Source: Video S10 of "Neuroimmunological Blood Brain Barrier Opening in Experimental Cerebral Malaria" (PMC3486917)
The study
The authors infect mice with rodent malaria parasites (Plasmodium berghei or P. yoelii) and use confocal microscopy through a cover-slipped cranial window to film small blood vessels in the cortex of living, anaesthetised animals. They compare mice with experimental cerebral malaria, mice with very high parasitemia and uninfected controls.

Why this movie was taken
It is one of a set on blood cell behaviour in cortical microvessels. It shows a CBA/CaJ mouse infected with P. berghei ANKA expressing GFP (infected red cells would be green), imaged at the onset of clear neurological signs (coma and behaviour score 3–7). Red is intravenously injected Evans blue, which binds plasma albumin and marks the vessel lumen. Blue is platelets, labelled in this study with injected anti-CD41 antibody. Unlabelled blood cells, including leukocytes, exclude the dye and appear dark; fast-moving cells are distorted into streaks by the slow laser scan. Single time series of 100 frames, about 1.6 s apart, 0 to 161.37 s on the printed clock. No scale bar is visible.

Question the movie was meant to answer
How do platelets and leukocytes behave in cortical microvessels of a mouse with neurological signs?

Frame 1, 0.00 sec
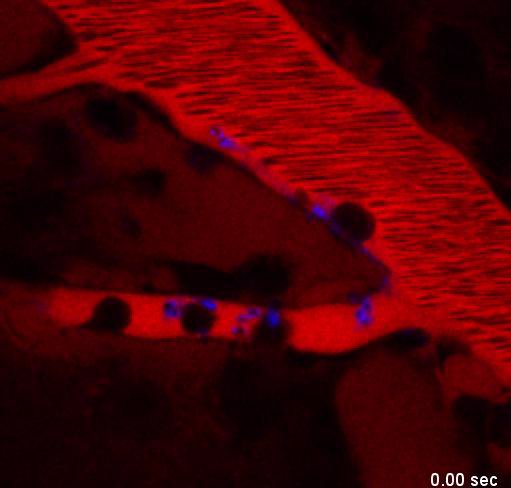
Two connected cortical vessels are carrying blood under very different conditions. Normally, endothelium lined with tight junctions keeps albumin in the lumen, resting platelets and leukocytes pass without sticking, and red cells flow through quickly. In experimental cerebral malaria, other work shows that inflamed endothelium upregulates adhesion molecules, so leukocytes and platelets bind to it, mostly in venules. The movie tests whether these cells hold on, roll or detach, and what that does to flow.

In the wide vessel, probably a venule, flow is brisk: red cells are smeared into dense dark streaks. One round leukocyte keeps a sharp outline against the wall near the junction, so it is arrested or moving slowly, and CD41-positive platelets line the same stretch of endothelium. The side branch holds bright plasma with no red-cell streaks, so its flow is probably slow or stalled. Three leukocytes there nearly span the lumen, one drawn to a point at the wall as if tethered, and platelet clusters sit against or beside two of them. No GFP-positive infected cell is evident. Evans blue also gives a dim signal in the tissue, perhaps from albumin leakage, though out-of-focus light could contribute. A single frame cannot establish firm adhesion.

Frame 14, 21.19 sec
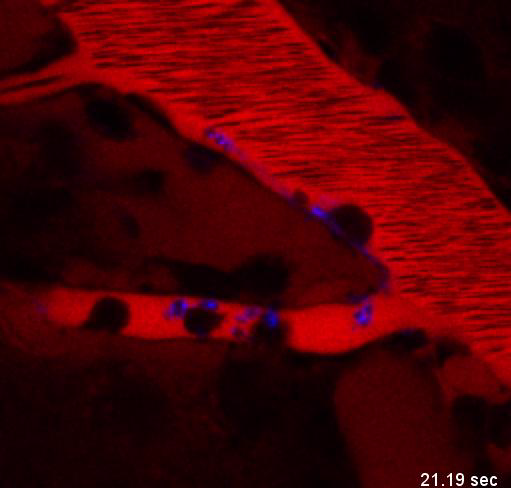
The leukocyte on the wide vessel's wall is now shown to be firmly arrested: it has kept its place for 21 s while red cells streak past, whereas selectin-mediated rolling would have carried it downstream. Firm arrest generally depends on integrins gripping ICAM-1 or VCAM-1, but those molecules are not labelled here. The CD41-positive platelets lining this wall, and a smaller dark cell beside them, also resist the shear.

No red cells pass through the leukocyte-filled branch, supporting severely reduced flow, while another small branch joining the wide vessel intermittently carries red-cell streaks. The middle leukocyte there has shifted slightly toward the junction and become pointed on that side, mostly late in the interval. The platelet cluster behind it moved with it, suggesting attachment. The leukocyte may be polarizing to crawl, although a small plasma movement could also deform and displace it. Its two neighbours stay essentially in place.

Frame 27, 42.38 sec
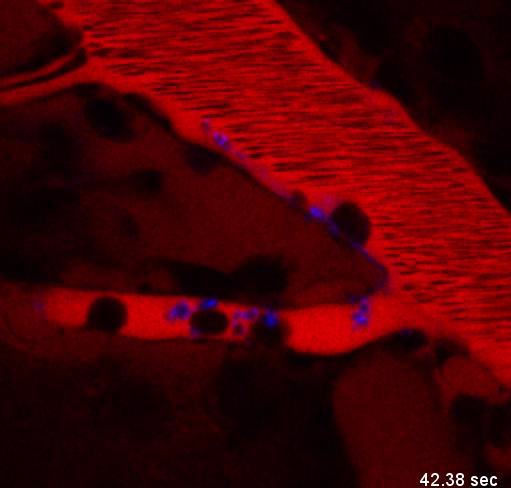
The middle leukocyte in the slow branch is moving along the vessel on its own, which favours crawling over passive drift. It has advanced about a fifth of its length toward the junction, its pointed front smoothing into an oval lying along the vessel, while its two leukocyte neighbours kept their places. Bulk plasma movement would probably have shifted loose cells together, although a weakly bound cell could still creep. If it is about 10 µm long, its speed is roughly 6 µm/min, within the range of integrin-dependent crawling elsewhere.

Most CD41-positive platelets above and behind it stayed put as it slid past, so, correcting my earlier reading, these are probably held mainly by the endothelium or each other; a small platelet patch remains at its lower rear. The leukocyte farthest from the junction has partly withdrawn its pointed tail and rounded up without detaching.

On the wide vessel, the arrested leukocyte and wall platelets have now withstood brisk flow for 42 s.

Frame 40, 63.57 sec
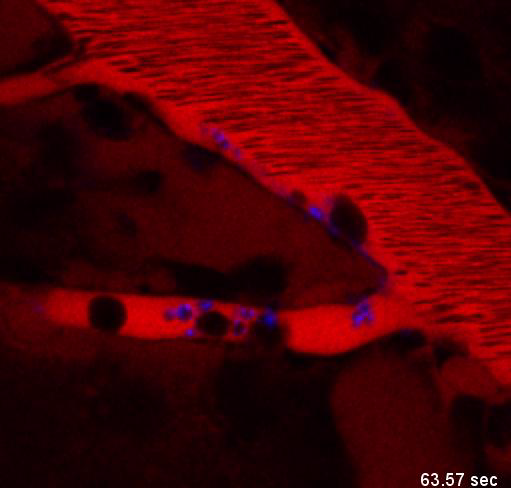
The leukocyte arrested on the wide vessel is now reshaping without losing its grip: over these 21 s its body tips along the vessel, away from the branch junction, until its long axis stands oblique to the wall. It protrudes into the stream as far as before, and its base on the endothelium narrows slightly, so it is leaning over its attachment, not spreading. Shear could push a soft cell over this way if flow runs in that direction, but its own cytoskeleton could also do it. The platelets beside it stay in place.

In the slow branch, the middle leukocyte has slowed to about half its earlier speed. Its front hardly advances toward the platelets and leukocyte ahead, while its rear draws in and its outline turns angular, so crowding may be limiting it. The platelet patch at its lower rear has separated and stayed behind, showing that this contact was weak. Several platelets show CD41 as rings around dye-excluding centres, as expected for a surface integrin.

The farthest leukocyte has lost its remaining tail and is round, yet holds position. No leukocyte has detached or visibly crossed the endothelium.

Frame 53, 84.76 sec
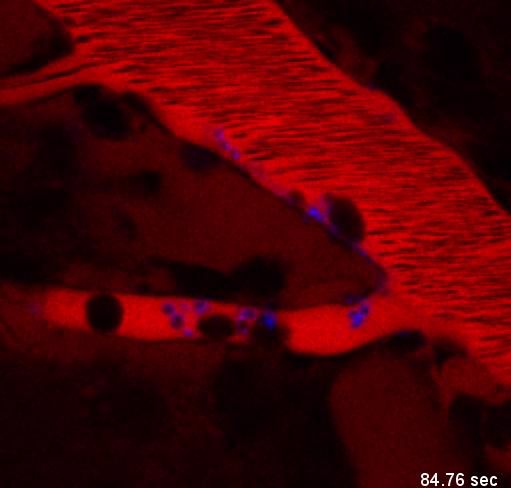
The middle leukocyte in the slow branch is still crawling, flattening into a long oval against the lower wall as it edges toward the junction at the same reduced pace, so crowding has slowed it without stopping it. Flattening probably enlarges its contact with endothelium and lets it squeeze beneath the platelets ahead.

Several CD41-positive platelets behind it shift the other way, away from the junction, and their cluster loosens into separate rings. The round leukocyte farthest from the junction also slips slightly that way. These opposing movements argue against plasma carrying the middle cell. The platelets may be nudged by a weak backward plasma movement or by contact with other cells. Their rearrangement corrects my earlier reading: some are only loosely held by the wall or each other.

The platelet cluster at the branch mouth also changes shape but stays put overall. On the wide vessel, the arrested leukocyte stays tilted and its base on the wall keeps shrinking, to about three-quarters of its width at 42 s. A smaller contact still holds it in brisk flow, so its adhesion has a reserve.

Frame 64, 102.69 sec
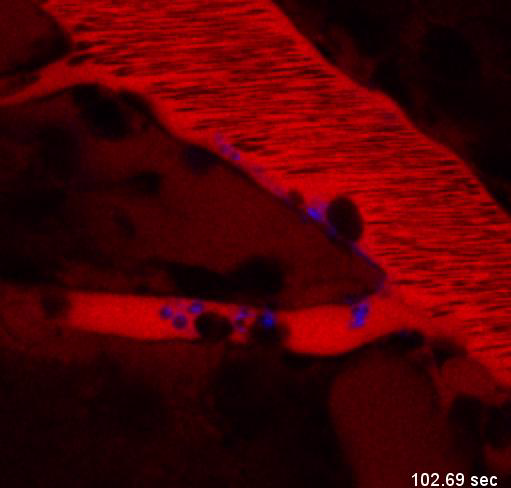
The round leukocyte farthest from the junction has let go. After holding its place apart from slight drift until about 99 s, it jumps more than a cell diameter away from the junction within about 3 s and now lies blurred where the branch leaves focus. At an assumed 10 µm diameter, it averaged about 4 µm/s, far too fast for crawling, so plasma probably carried or rolled it. If the branch is a tributary draining into the wide vessel, that plasma moved backward. Its earlier tail withdrawal and rounding may have been gradual loss of wall contact. A faint CD41-positive patch had marked the place where it stops; this signal falls sharply as it arrives, so the leukocyte probably displaced or covered platelets there.

The leukocytes nearer the junction stay behind, so they are held more firmly, by adhesion or crowding. The middle one passed its most advanced point at about 85–91 s and is beginning to inch back and shorten. It does so before its neighbour leaves and does not jump with it, which argues against one pressure pulse moving both. The platelets beside it are not swept away, so brisk flow has not resumed. On the wide vessel, the arrested leukocyte and wall platelets remain.

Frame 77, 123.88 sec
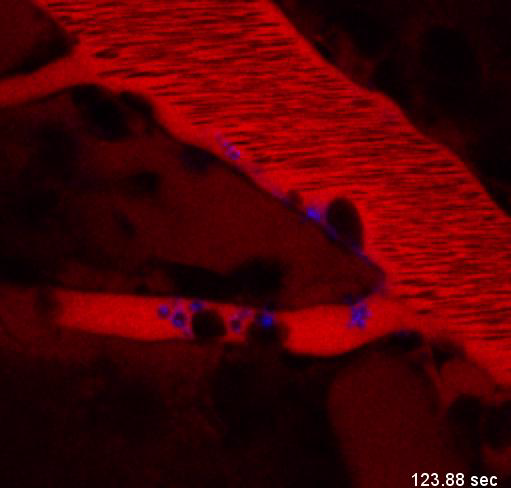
The middle leukocyte in the slow branch has reversed. Over these 21 s it backs away from the junction by about a seventh of its diameter, mostly because its front draws in while its rear gives ground more slowly, and its long oval becomes nearly round, fastest after about 115 s. A CD41-positive platelet just ahead shifts back with it, while the platelets behind largely hold their spacing. The leukocyte has probably lost its front-rear polarity, which would interrupt crawling, though a weak backward plasma pull on a loosening cell could also explain this. Its earlier advance was therefore not a lasting migration toward the junction.

The released leukocyte moves a little farther along the branch by about 106 s, then stays put, so it has probably lodged or re-adhered where the branch leaves focus. No brisk red-cell flow follows.

On the wide vessel, the arrested leukocyte regains wall contact: from about 110 s its base broadens by roughly a third, now toward the branch junction. This probably strengthens its hold on the endothelium against the continuing flow.

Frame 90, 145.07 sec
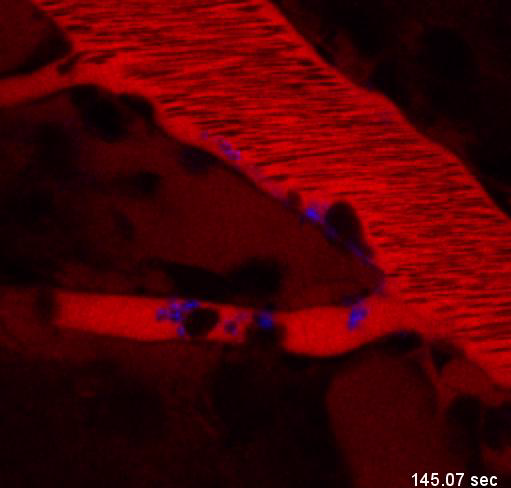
The middle leukocyte in the slow branch keeps creeping away from the junction, so its reversal is sustained. It backs up steadily by about a fifth of its diameter, more than its neighbours or the lodged leukocyte shift. At an assumed 10 µm diameter this is roughly 5 µm/min, close to its forward speed. From about 138 s its round outline turns into a tilted oval with a blunt point facing the junction. Renewed crawling probably explains this, with the point as a trailing edge or a remaining attachment. The CD41-positive platelet ahead shifts partway back too, so slow plasma backflow acting on loosely held cells remains possible.

The platelets behind it crowd together against the opposite wall, with one at its lower rear, suggesting that the leukocyte is pushing into a held cluster. The cluster at the branch mouth becomes more compact without leaving.

On the wide vessel, the arrested leukocyte sends a thin taper along the endothelium toward the junction, advancing by roughly a quarter of its width while the main body stands as tall as before. It keeps its grip, and no leukocyte visibly crosses the wall. Farther along this wall, another platelet appears at about 130 s and creeps slowly toward the attached cluster.

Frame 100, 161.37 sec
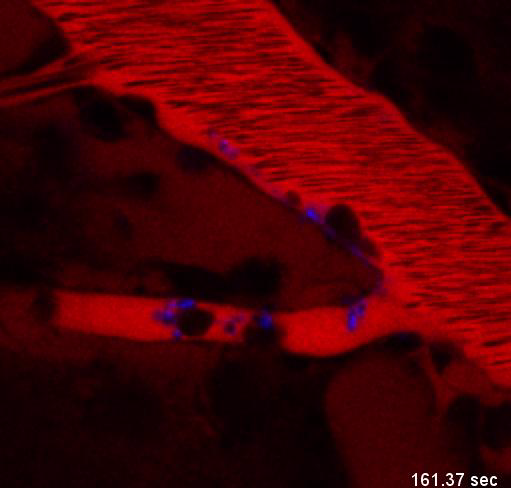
The leukocyte arrested on the wide vessel completes a low lobe toward the branch junction and then stops extending it. The earlier taper becomes a distinct lobe by about 153 s, set off from the main body by a shallow notch, while the body holds its place. A thin layer of plasma then shows beneath the tip, so the lobe's end is held poorly and probably does not pull the cell forward. A protrusion is the likeliest reading, because the lobe grew continuously from the cell's base, although a second, flatter cell beside it could look similar. Having resisted brisk flow for 161 s, the cell is firmly adherent, but it never clearly crawls away or crosses the wall.

In the slow branch, the middle leukocyte creeps another sixth or so of its diameter away from the junction and rounds up, losing its blunt point. The CD41-positive platelets behind it shift the same way and bunch at the wall, while the platelet ahead stays nearly put. This supports the leukocyte pushing them more than general backflow.

Red cells streak through the other small branch again, but none cross the leukocyte-filled one, so its severely reduced flow persists to the end.

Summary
In inflamed cortical vessels, adhesion holds leukocytes and platelets against endothelium while plasma flow pulls on them. In the wide vessel, probably a venule, one leukocyte stayed arrested for all 161 s in brisk red-cell flow. Its body tipped away from the branch junction and its base on the wall shrank by about a quarter by 85 s; from about 110 s the base broadened again and grew a low lobe toward the junction, complete by about 153 s, unless that lobe is a second cell. The focal depth held, so these are real shape changes. CD41-positive platelets stayed on the same wall throughout, although the cluster farther along it rearranged and gained a slowly creeping platelet.

The side branch contained plasma, leukocytes and platelets but no red-cell streaks. Its middle leukocyte probably crawled toward the junction until about 85 s, began to reverse by about 91 s, rounded up by 124 s, and returned close to its starting place by 161 s. The farthest leukocyte lost its tail by 64 s, let go at about 99 s, moved more than a cell diameter within 3 s, and lodged where a CD41-positive patch had been. The leukocyte nearest the junction stayed. Platelets beside the middle cell loosened and regrouped, but brisk flow never resumed.

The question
Leukocytes arrest firmly, change shape, probably crawl, and occasionally release. Platelets persist singly or in small clusters on endothelium and beside leukocytes, some held weakly enough to rearrange. In a companion movie of a mouse with very high parasitemia, platelets almost never stay in place from one frame to the next, so their persistence here is not usual in heavily infected blood. The movie answers the question partly. Arrest in the wide vessel is clear from 0 to 161 s; slow movement and reversal show at 42, 85, 124 and 161 s; release falls between 99 and 103 s. Crawling is less certain because weak plasma movement could contribute, and platelet–leukocyte binding is not proven by proximity. The leukocyte types are unknown; in this model macrophages, neutrophils and CD8+ T cells arrest in postcapillary venules [PMC4256476]. One field in one mouse cannot link these behaviours to neurological signs or show that the cells caused the slow flow.

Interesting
1. The middle leukocyte reversed direction and returned near its start, and the reversal began before its neighbour released, so one pressure pulse does not explain it. It may be probing the endothelium without a stable directional cue, as patrolling monocytes do elsewhere with loops and sharp turns, at 9–17 µm/min in venules and other small vessels [PMC5742122]; CD8+ T cells crawl at about 3 µm/min in this model [PMC4256476]. Confidence is moderate, since backflow is possible. Tracking Ly6C-, Ly6G- or CD8-labelled leukocytes alongside injected tracer beads, with and without LFA-1 blockade, would separate crawling from drift.

2. The farthest leukocyte withdrew its tail over tens of seconds before releasing, and it left away from the wide vessel, against the expected flow if the branch is a draining tributary. Gradual loss of adhesion may precede detachment. The sequence is clear, but the causal link is uncertain with one event, flow direction is unmeasured, and a pressure change could have dislodged it. Fast volumetric imaging of many releases, with flow measured by beads, would show whether rounding predicts detachment.

3. The branch stayed filled with plasma but lacked visible red cells, while a neighbouring branch carried them intermittently. Other work in this model found postcapillary venules narrowed by arrested leukocytes but still perfused at their centre [PMC4222339]. Adherent cells may obstruct or filter red-cell entry in this small branch, or an unseen upstream blockage may stop supply. The absence is well supported in this plane; the cause is a guess. Labelled red cells and tracer imaged through the whole branch, before and after anti-adhesion antibodies, would test this.

